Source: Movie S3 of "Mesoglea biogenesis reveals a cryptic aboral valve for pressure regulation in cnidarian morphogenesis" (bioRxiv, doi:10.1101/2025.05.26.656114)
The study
The authors examine how the mesoglea, the extracellular matrix layer between the two tissue layers of this sea anemone, is built, and what it does while the swimming larva elongates into a polyp, a change driven by muscle-generated fluid pressure in the body cavity. They perturb the matrix with drugs and film living animals.

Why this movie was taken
It compares animals under two conditions. Part 1 is a vehicle control (0.1% DMSO); Part 2 is treated with 50 µM 2,2'-bipyridine (BPY), an inhibitor of prolyl-4-hydroxylase, an enzyme needed to hydroxylate collagen. According to the methods, larvae 3 days post-fertilization were placed singly in wells of a 384-well plate at 27 °C and imaged in brightfield with a 4x objective every 5 min for three days. There is no fluorescent marker; the bright disc is the well. The printed clock is probably hours:minutes. The scale bar length is not stated for the movie, nor is the genotype.

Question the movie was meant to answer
What happens to the body of the animal and its surroundings over time, and does it differ between control and BPY?

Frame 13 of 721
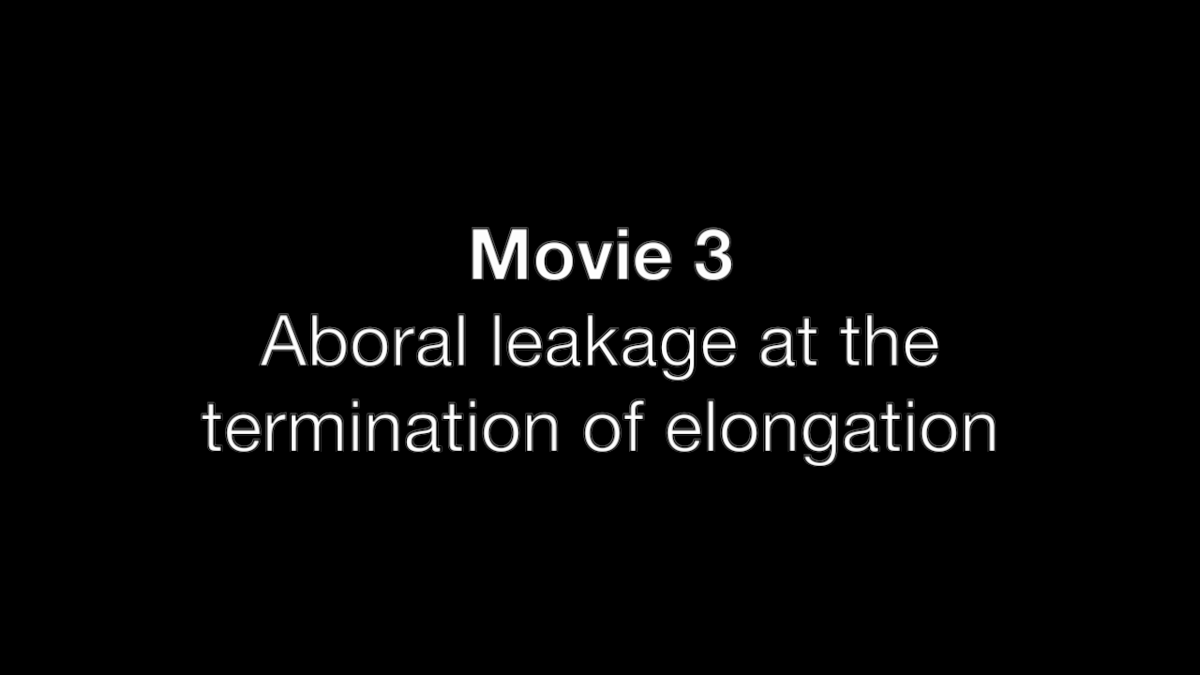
The animal, loaded into its well as a three-day larva, is the sea anemone Nematostella, a hollow two-layered tube: an outer ectoderm and an inner endodermal layer carrying epitheliomuscular cells, with the collagen-rich mesoglea between them. Its only established large opening is the mouth at the oral end; the aboral end leads during larval swimming and becomes the foot of the polyp. When the muscles contract around the closed, fluid-filled cavity, they raise its pressure, and in earlier work this hydraulic loading helped drive elongation into a polyp. The wall must then stretch without bursting, and the mesoglea is the likely load-bearing layer.

BPY tests that role. Prolyl-4-hydroxylase makes the hydroxyproline that stabilises the collagen triple helix, so blocking it should weaken newly made matrix. BPY also chelates iron, so other iron-dependent enzymes could be affected.

No animal is visible yet, so its stage and starting state cannot be judged. The title card gives the authors' reading, "aboral leakage at the termination of elongation", which implies that cavity contents escape at the foot end as lengthening stops. It does not say in which condition. The coming frames must show whether material really leaves aborally, rather than through the mouth, and whether body length or girth falls with it.

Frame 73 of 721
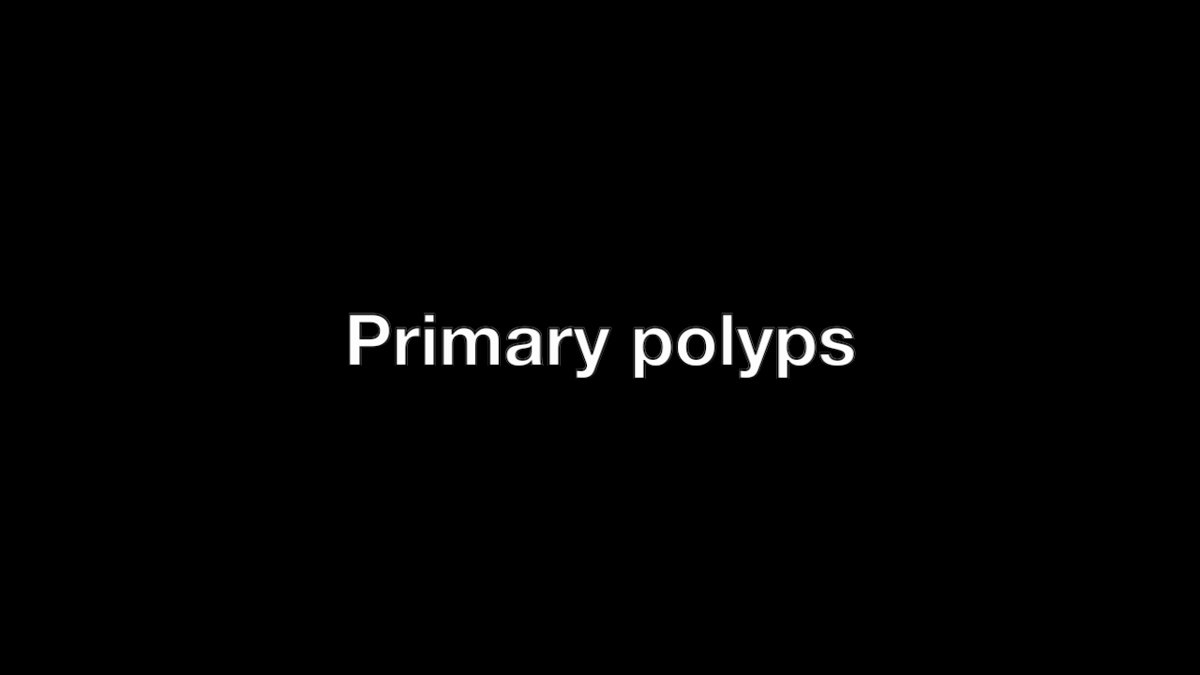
No animal is on view yet, so nothing can be said about its behaviour. The new card, "Primary polyps", names the stage that follows elongation. The methods start from larvae at 3 days, so the card may name either the stage at filming or the one they reach.

The stage matters because a primary polyp is known to have a lengthened body column, four tentacles around the mouth and eight mesenteries dividing its cavity (PMC7467937), with working muscle in its wall. Those muscles can squeeze the cavity hard, so a leak at this stage would test a wall that has already been stretched. An aboral leak could be a tear in weakened mesoglea, but it could also be a normal valve: Hydra has an aboral pore in its foot. Release in the DMSO control too, with the body recovering afterwards, would favour a valve.

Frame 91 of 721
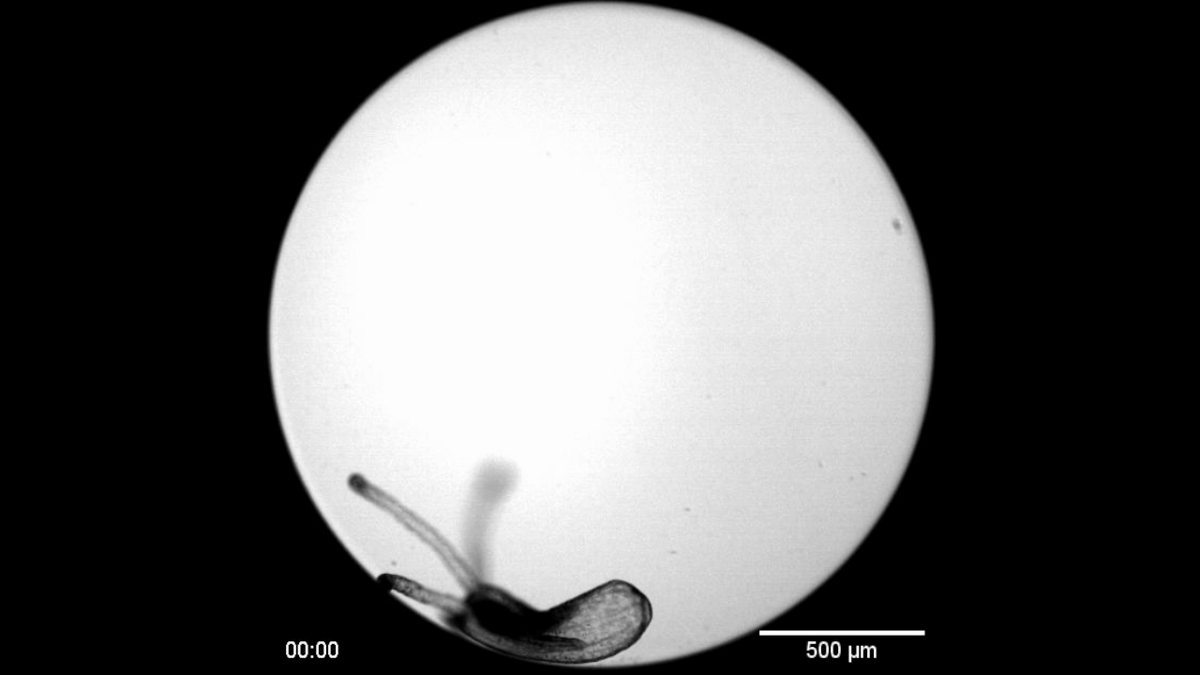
The animal is already a primary polyp at the printed 00:00. At least three slender tentacles extend from its oral end, the longest in focus roughly 450 to 480 µm by the 500 µm scale bar. Their extension suggests that fluid pressure holds them out, since in Nematostella the tentacle lumen is continuous with the body cavity. Their dense tips probably reflect packed stinging cells, as known from other work.

The body column bends along the well wall. Its rounded aboral end looks swollen and translucent, consistent with a fluid-filled cavity under a thin wall, while the darker oral half probably holds the pharynx and mesenteries or is more contracted. A faint dark band just inside the foot tip marks off a small cap, perhaps a thicker or more contracted ring of wall. The aboral outline is continuous and no plume or expelled mass lies beside it, so this is a pre-leak baseline. The frame does not name the treatment; its place in the movie suggests the DMSO control.

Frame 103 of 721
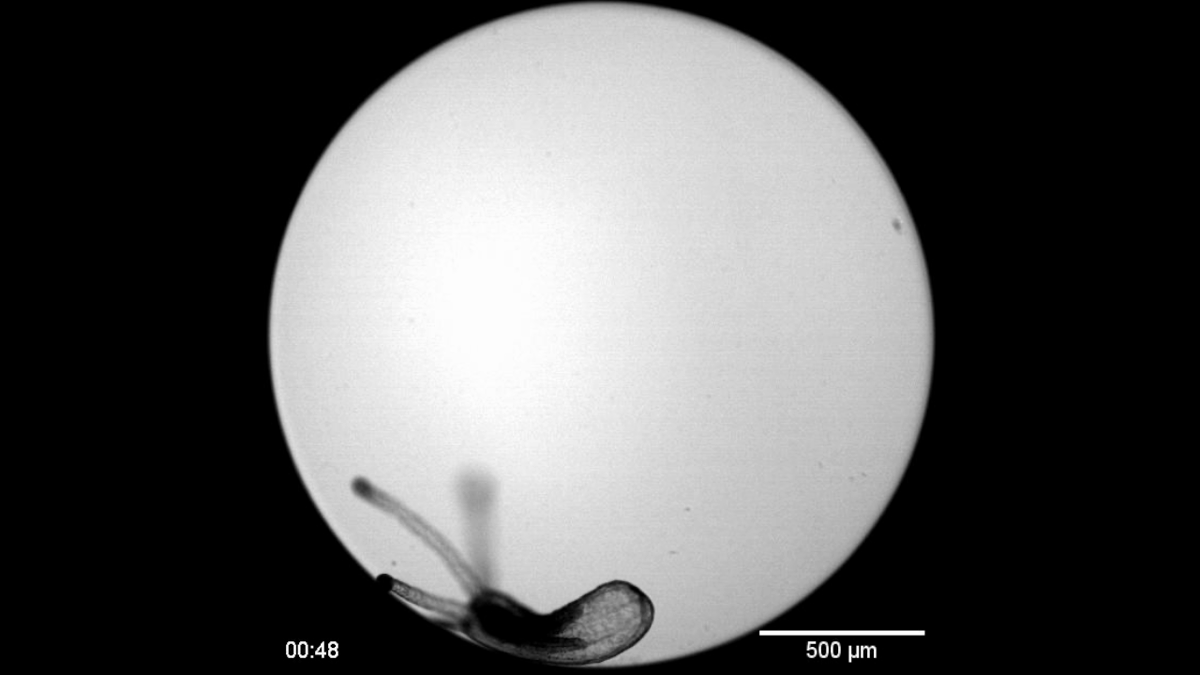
The polyp holds a steady resting posture, with its cavity apparently still filled and sealed. The aboral end stays as rounded and translucent as before, its outline unbroken, and no material gathers beside it. The column keeps its bend and girth, so there is no sign of a strong squeeze or of fluid loss.

Only the tentacles move clearly. The out-of-focus one straightens and swings its tip some 60 µm, mostly early on, while the longest in-focus one shifts slightly. Local contraction of tentacle muscle working against its fluid core could do this without emptying the body cavity, though passive drift would look similar.

The animal has probably been still for 48 minutes. The clock is best read as hours:minutes, because in a companion movie of this study a clock of the same form runs to about 65:00 while a larva becomes a polyp, a change that takes days. Its 12-minute step is longer than the stated 5 minutes, so contractions lasting less than that can fall between views.

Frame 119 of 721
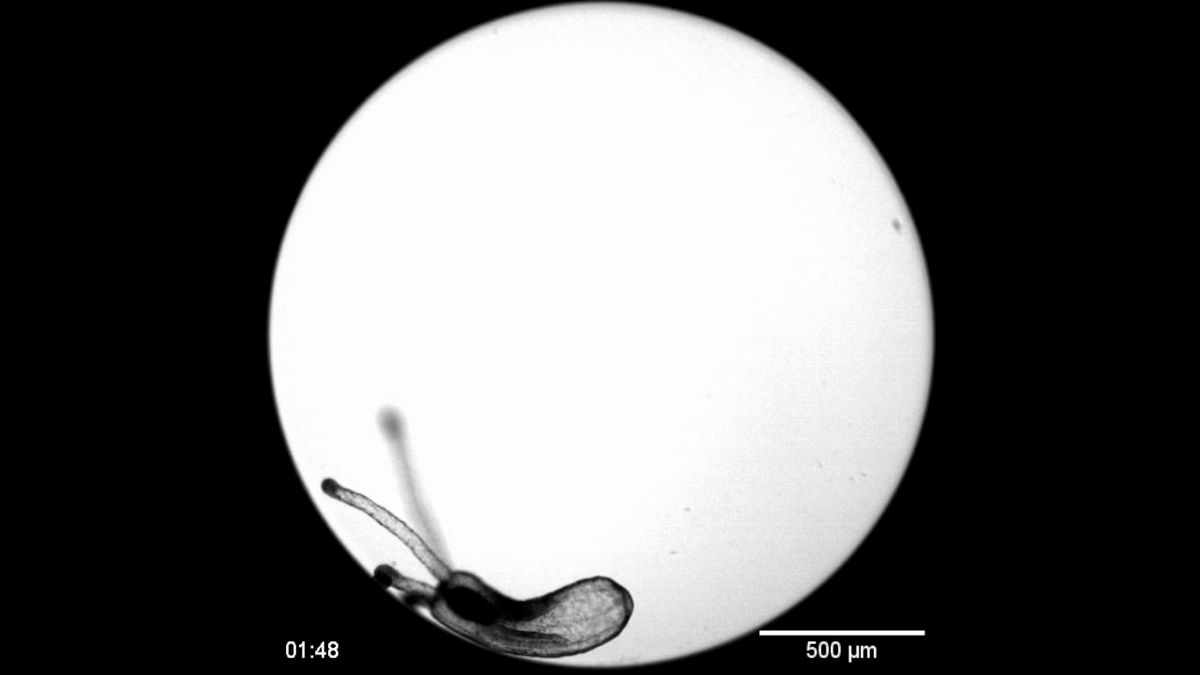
The polyp is changing posture, still with no sign of leakage. For most of the interval only the tentacles move: the longest in-focus one swings up and back, and a shorter one near the wall briefly foreshortens, then re-extends. Such reversible bending fits local muscle action against a fluid core that stays pressurised.

Late in the interval, by 01:48, the oral end shifts about 100 µm and the aboral end about 60 µm the same way. The tall tentacle sharpens and looks longer, so the animal has probably rolled or tilted its head; this is weak evidence for true lengthening. The head now shows a dense oval inside a paler wall, probably the pharynx, which favours internal anatomy over contraction as the cause of the dark oral half.

The aboral wall remains rounded and unbroken, without marked collapse. The brighter, saturated background could hide a thin plume, but no dense expelled mass is present.

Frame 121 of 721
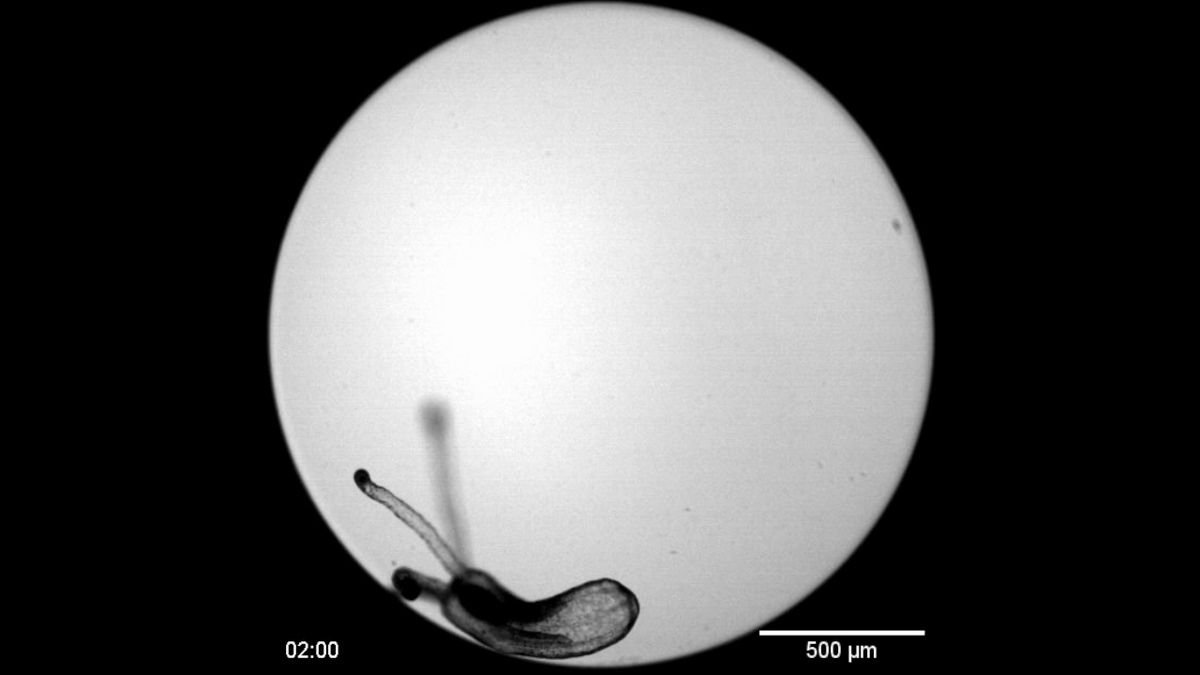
The polyp is pulling its head slightly toward its foot while the body cavity stays filled. In a single 12-unit clock step, the oral end moves about 45 µm and the aboral end only about 15 to 20 µm the same way. The column has therefore probably shortened slightly, perhaps through mild contraction of its longitudinal muscles, although another roll could foreshorten it similarly.

The tentacles swing with the head: the in-focus tip travels about 100 µm and the out-of-focus one about 130 µm. Both remain extended, so their fluid core is probably still pressurised. Two dense tips now lie together near the well wall, which suggests at least four tentacles, the number typical of a primary polyp.

The aboral end keeps its rounded outline and girth. The less saturated background makes a plume easier to detect, yet none appears, so this small movement brings no visible leak.

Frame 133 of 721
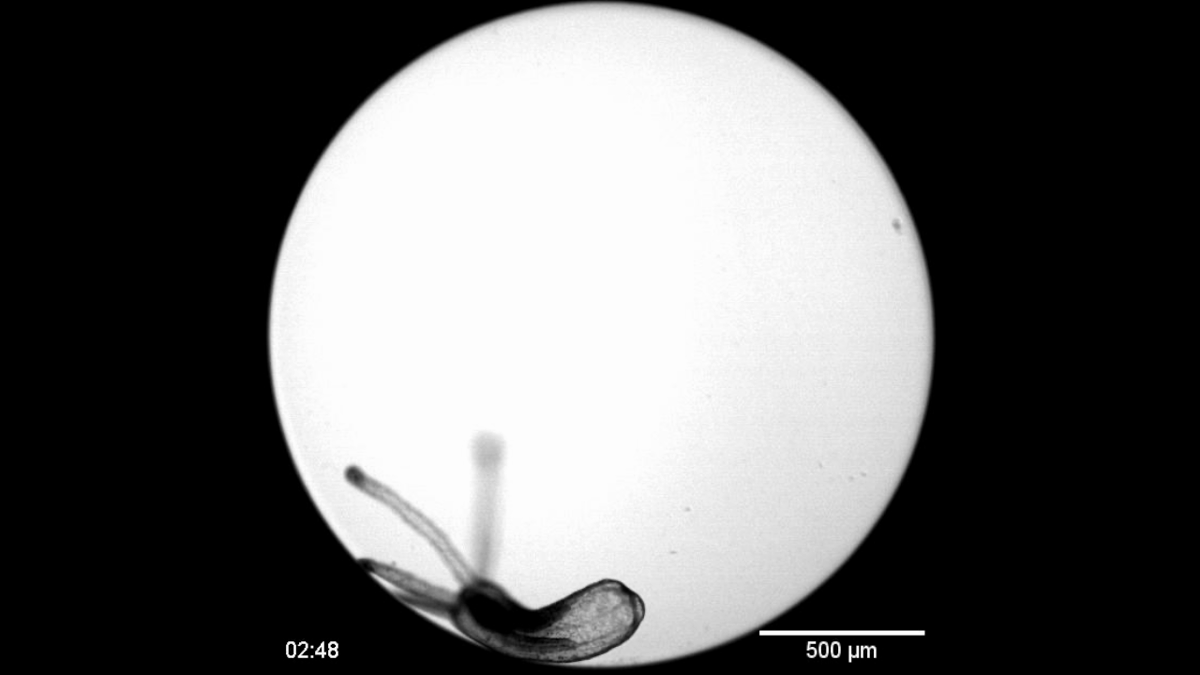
The polyp is spreading its tentacles while its head edges a little further toward the foot. The two tentacles beside the well wall change most: at 02:00 their dense tips sit folded close to the mouth, by 02:24 one reaches the wall, and by 02:36 both lie outstretched, the visible one spanning roughly 280 µm instead of 150 µm. Relaxing tentacle muscle would let cavity fluid refill them, although uncurling or tilting into the plane could account for much of the gain. The tall out-of-focus tentacle meanwhile appears shorter, probably because it tilts.

The oral end shifts about 50 µm and the aboral end only 15 µm, which continues the mild shortening or roll seen earlier.

The small cap at the foot tip now stands out more. The dark band that bounded it from the start coincides with a shallow dent in the outline, so the cap looks like a separate lobe. A ring of wall contracting around the foot could do this, as could a fold seen edge-on. The cavity behind it stays wide, and no expelled mass is visible, so this is not yet a leak.

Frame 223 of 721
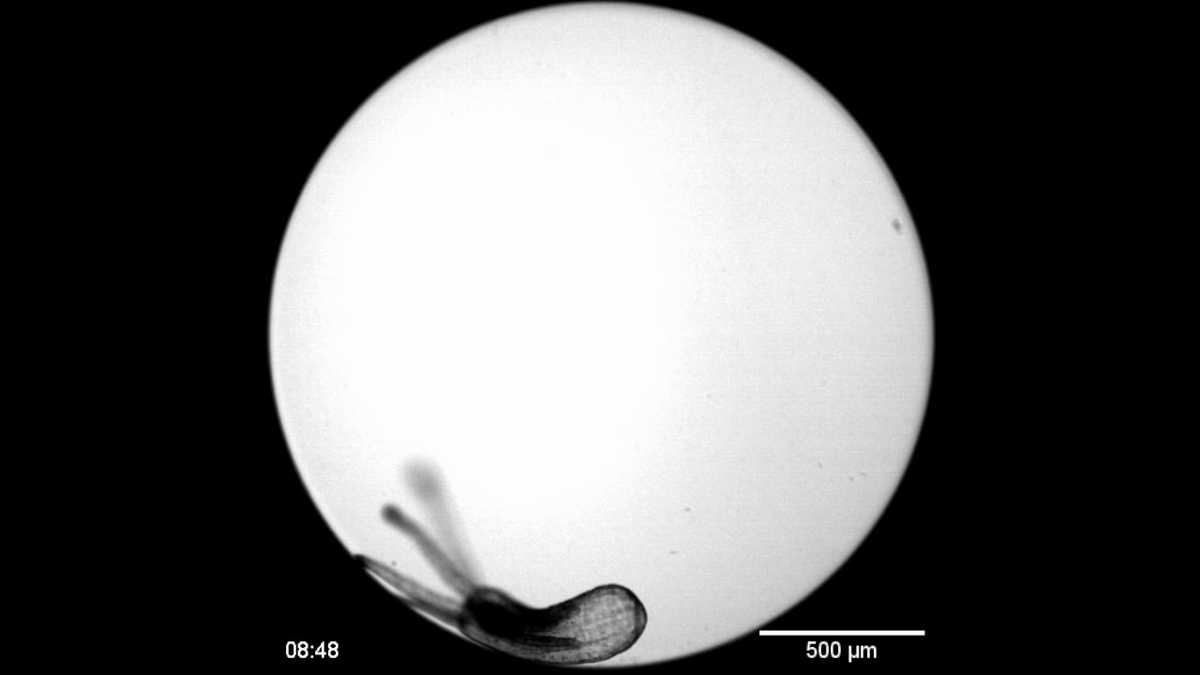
The polyp keeps its cavity filled while its foot outline smooths and its tentacles keep changing posture. The dent around the foot cap flattens after about 04:12, and by 05:36 the end is a single rounded dome, but the dark band inside the tip remains visible to 08:48. The dent is therefore transient, whereas the band is probably a lasting feature of the wall there, such as a muscular or thickened ring. Near 08:00 one shoulder of the aboral chamber briefly bulges and then flattens, perhaps from uneven wall contraction. Column length and girth barely change and no particles collect beside the foot, so no leak is visible.

The longest tentacle stays outstretched until about 05:36, then bends down until its tip is lost against the well wall by 06:48. By 08:48 it is free again but shorter, roughly 330 µm instead of 480 µm, and its shaft looks thicker and darker. Its longitudinal muscle has probably contracted, pushing some fluid back toward the body cavity, though tilt out of focus could explain part of this. The out-of-focus tentacle swings about 220 µm toward it, mostly after 05:36, while staying extended. The tentacles therefore seem to act separately, without a whole-body squeeze.

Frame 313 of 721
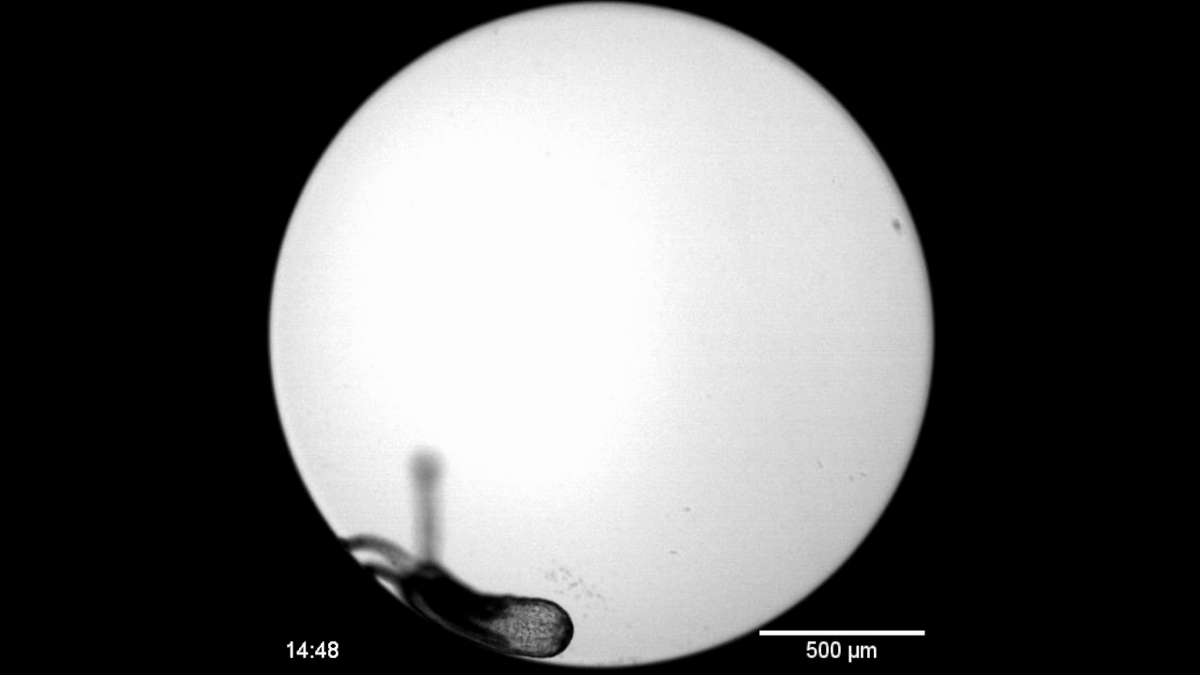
The polyp makes a sudden whole-body squeeze, and probable cavity contents appear at its foot within 12 to 24 minutes of its start. At 10:36 the column and tentacles are still extended. By 10:48 the tentacles have shortened, the mesenteries are bunched orally and the foot is drawn about 270 µm toward the head; by 11:00 it has moved nearly 400 µm and the aboral chamber has widened from about 215 to 265 µm. Longitudinal muscle, probably including that of the mesenteries, would drive fluid into this thin-walled end. At 11:00 granules lie just beyond the foot tip, far from the mouth. Aboral release is the likely source, although shed surface cells or mucus remain possible.

The column and tentacles then re-extend, and the aboral wall makes three ring-like constrictions, beginning at about 12:00, 13:12 and 14:12. Each starts at the oral edge of the chamber and reaches the foot within 12 to 24 minutes, pinching the tip into a dark knob before it rounds up again. This is circular-muscle activity resembling peristalsis. The granule patch does not grow with these waves.

The chamber narrows to about 185 µm by 12:48 and 180 µm at the end, from lost volume, raised circular tone or both. The foot always regains a closed outline, so a resealing outlet or small, quickly sealed breach fits better than a lasting tear. No opening is visible.

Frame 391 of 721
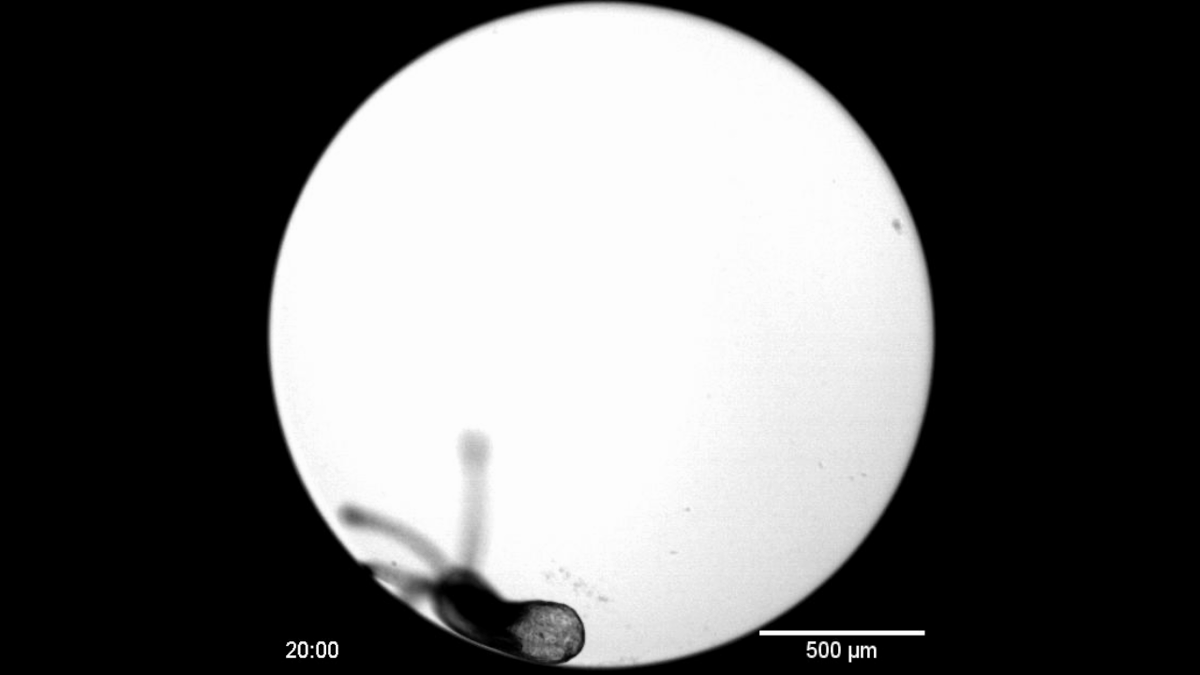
The polyp shortens gently at low volume, with no visible second leak. Its oral end moves about 110 µm toward the foot, while the foot advances only about 35 µm, mostly by 15:36. The column therefore loses roughly 75 µm in projection, probably through slow longitudinal contraction, although a tilt of the head could contribute. The aboral chamber stays closed and about 180 µm wide, still well below its width before the squeeze, so any lost volume has not obviously been regained.

The specks beside the foot stay in place and do not become more numerous. They have probably settled or stuck in mucus, and this supports one brief release over continuous seepage through an open tear.

The tentacles still hold enough fluid to work. The one nearest the well wall looks short and dark at 15:36, then re-extends to about 330 µm, while the out-of-focus one stays long. The first fits a local contraction followed by refilling, though tilting toward the viewer could mimic it.

